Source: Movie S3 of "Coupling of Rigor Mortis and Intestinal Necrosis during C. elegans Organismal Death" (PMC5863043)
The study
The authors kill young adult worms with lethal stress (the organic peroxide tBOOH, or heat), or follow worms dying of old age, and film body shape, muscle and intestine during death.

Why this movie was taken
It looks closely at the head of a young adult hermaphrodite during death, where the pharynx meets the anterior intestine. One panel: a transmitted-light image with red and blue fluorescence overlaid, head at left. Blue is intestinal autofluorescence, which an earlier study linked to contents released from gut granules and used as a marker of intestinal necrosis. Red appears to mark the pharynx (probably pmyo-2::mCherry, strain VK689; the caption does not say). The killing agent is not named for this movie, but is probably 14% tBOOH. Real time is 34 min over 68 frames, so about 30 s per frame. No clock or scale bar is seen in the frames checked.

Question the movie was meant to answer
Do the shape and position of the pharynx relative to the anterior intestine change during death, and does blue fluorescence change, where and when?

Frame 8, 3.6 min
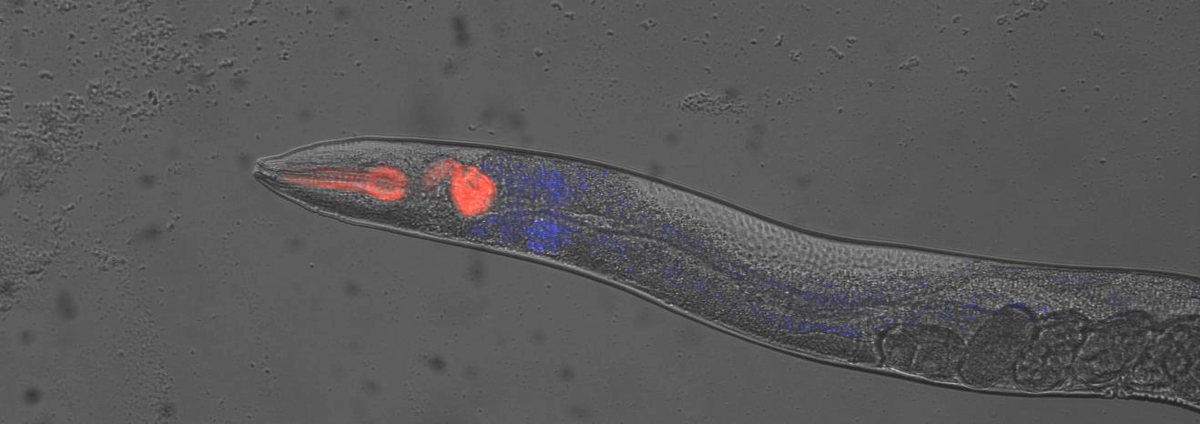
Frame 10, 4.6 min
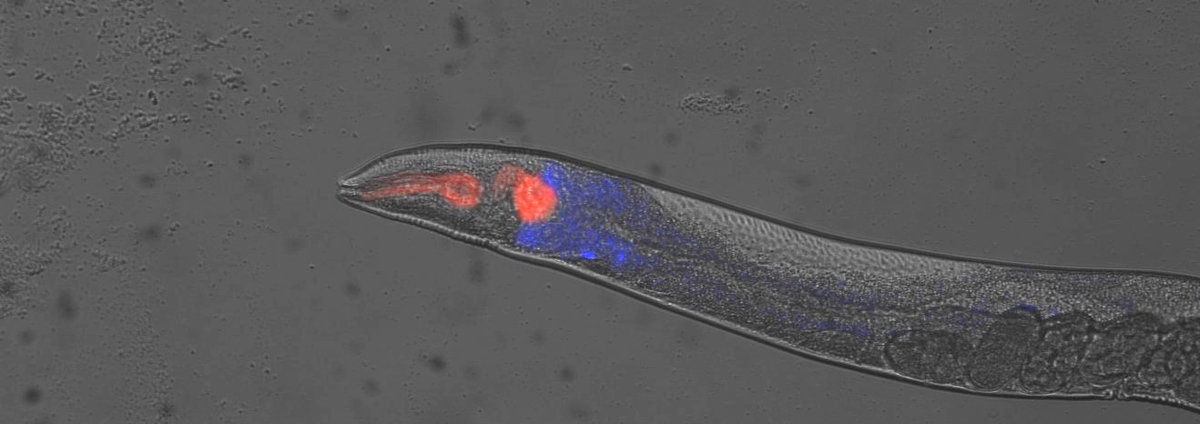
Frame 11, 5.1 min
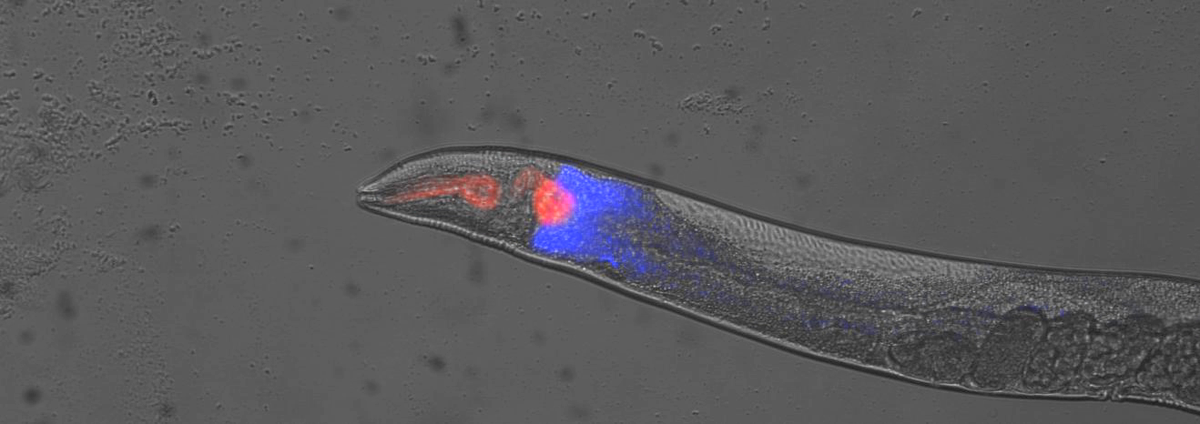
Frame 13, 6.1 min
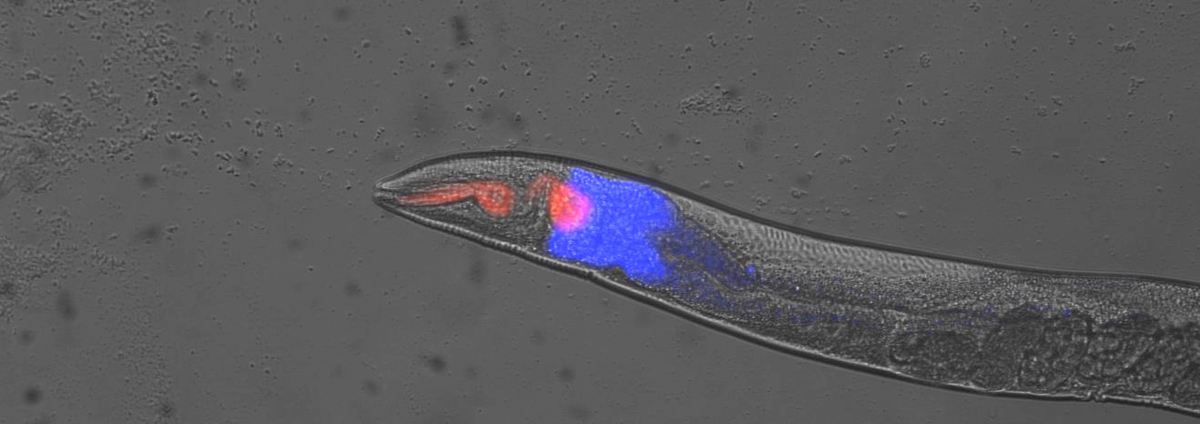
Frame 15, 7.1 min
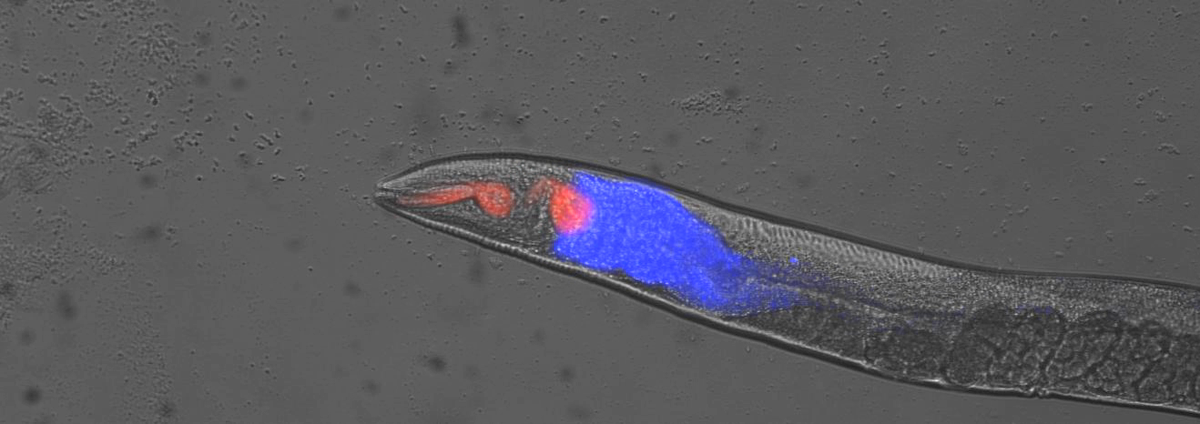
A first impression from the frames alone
Muscle tension seems to be lost in a different order from the one in which it was gained. Seen: the head contracts first (from about 2.5-3 min) and the midbody several minutes later (about 6-9 min). The midbody is the first to lengthen (about 9.6-10.1 min). The two pharyngeal bulbs then travel forward together with the isthmus still buckled, and their spacing only widens clearly from about 13.7 min. The head thus stays compressed for about 10 min and the midbody for only a few. Inference: relaxation is not a copy of the contraction wave following at a fixed delay. Head muscle may enter a longer rigor, or later-contracting muscle may have less calcium or a different ATP history. The notes describe contraction and relaxation but do not contrast their order. Caveats: contraction behind the field could pull the vulva tailward, and a buckled isthmus may recover slowly whatever the muscle does.

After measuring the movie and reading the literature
Dying worm's head does not relax last
In the one dying worm measured closely, the head squeezed first and sprang back slowly, but it began to lengthen before the middle had finished shortening, so the claimed reversal of order was not found.

Tests that are missing come first. Muscle tension, calcium and ATP cannot be read from this movie, the tail is out of view, and Movie S1 was not checked with independent landmarks. What follows concerns lengths in one worm, plus published curves.

A worm killed by lethal stress shortens from head to tail and then partly regains its length. The first reader thought recovery ran in another order, midbody first and head minutes later, perhaps because head muscle stays longer in rigor.

The visible events are there. The stage is still. The head shortens from about 252 to 196 px by 5.6 min, the vulva is drawn headward until about 9.1 min and then slides tailward, and the bulbs advance with the isthmus kinked.

The order is not supported. In 1 of 1 worm, bulb spacing is least at 5.6 min and 8% up by 9.1 min, when bulb-to-vulva distance only reaches its minimum. Half-recovery comes near 12.4 min for head and bulb spacing and 12.1 for bulb-to-vulva. Tissue behind the pharynx lengthens with the vulva. Between 9.6 and 12.7 min the distance from vulva to a landmark behind it falls from 173 to 143 px, the refuting result the reader named.

Some measurements go the other way. The midbody recovers faster from 9.1 to 11.2 min, head length is flat from 8.6 to 10.1, and red whole-bulb centroids stay flat until 13.7, which I attribute to fading without proof. Dorsal flow gives a stretched midbody early, possibly an error. In Movie S1 the second and sixth eighths recover together at 10 min, but the poorly tracked nose-most eighth only at 19.75.

The source paper plots regional length. In Figure 1B (n = 15) anterior recovers first. In Figure S1, by eye, anterior begins before the mid-body minimum in 5 of 6 worms and ties in 1; worms 2 and 4 have a long anterior plateau. The passages read do not discuss relaxation order, and a limited search found no paper that does.

I keep a narrow conclusion: a head-to-tail wave with slow local recovery explains this worm best, about 75% likely. Why the head recovers slowly is untested: longer rigor, a kinked pharynx, bending and swelling all remain possible.

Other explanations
1. Head muscle holds a longer rigor and releases after midbody (about 12%). For: flat head length at 8.6-10.1 min, late fast phase, flat red centroids, nose-most eighth of Movie S1. Against: onset is not later in the head, tissue behind the pharynx recovers with the vulva, 0 of 6 worms in Figure S1 clearly midbody first.
2. Mechanical lag: a kinked pharynx packed against the gut resists re-extension whatever the muscle does (about 35% as a contributor). For: isthmus still kinked while bulbs advance. Not separable here.
3. Osmotic recovery sets the pace; the paper argues for Ca2+-dependent osmotic effects. Untested in this movie.
4. Artefact of drift, focus or fading: under 5% for the motion itself; fading probably biases late red centroids.
5. Bending: ventral and dorsal segments disagree, so part of the vulval motion may be bending, perhaps 30% as a contributor.

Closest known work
PMC5863043 (source; opened; figures): nearest known. Same deaths, regional length and recovery plotted; relaxation order not discussed in the passages read, and its curves speak against the claim. What is left as new: nothing established; only the untested idea of longer-held head shortening in some worms. PMC3720247 (opened): the word search returned no match, so no evidence either way; its abstract covers the fluorescence wave. PMC9598799 and PMC7802552 (abstract openings only): rigor onset in pig tendon, resolution in trout; no head-to-tail order seen in those openings. Stroustrup 2013 known only as cited in the source.

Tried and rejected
Flow for the nose before about 5.6 min disagreed with segmentation. Late red centroids set aside for fading, though they agree with the first reader. The a check vulva seed wandered at 6-8 min; a check seed used, with its own weak matches. In Movie S1 the fifth segment stretches to 1.28, implausible, showing the error of that map, and the nose-tip threshold failed. First flow run returned nothing. Not done, call budget nearly spent: independent landmarks in Movie S1, strain in Movies S4 and S5. Not possible here: muscle calcium, ATP or tension, whole-worm strain in this movie, muscle-defective worms.

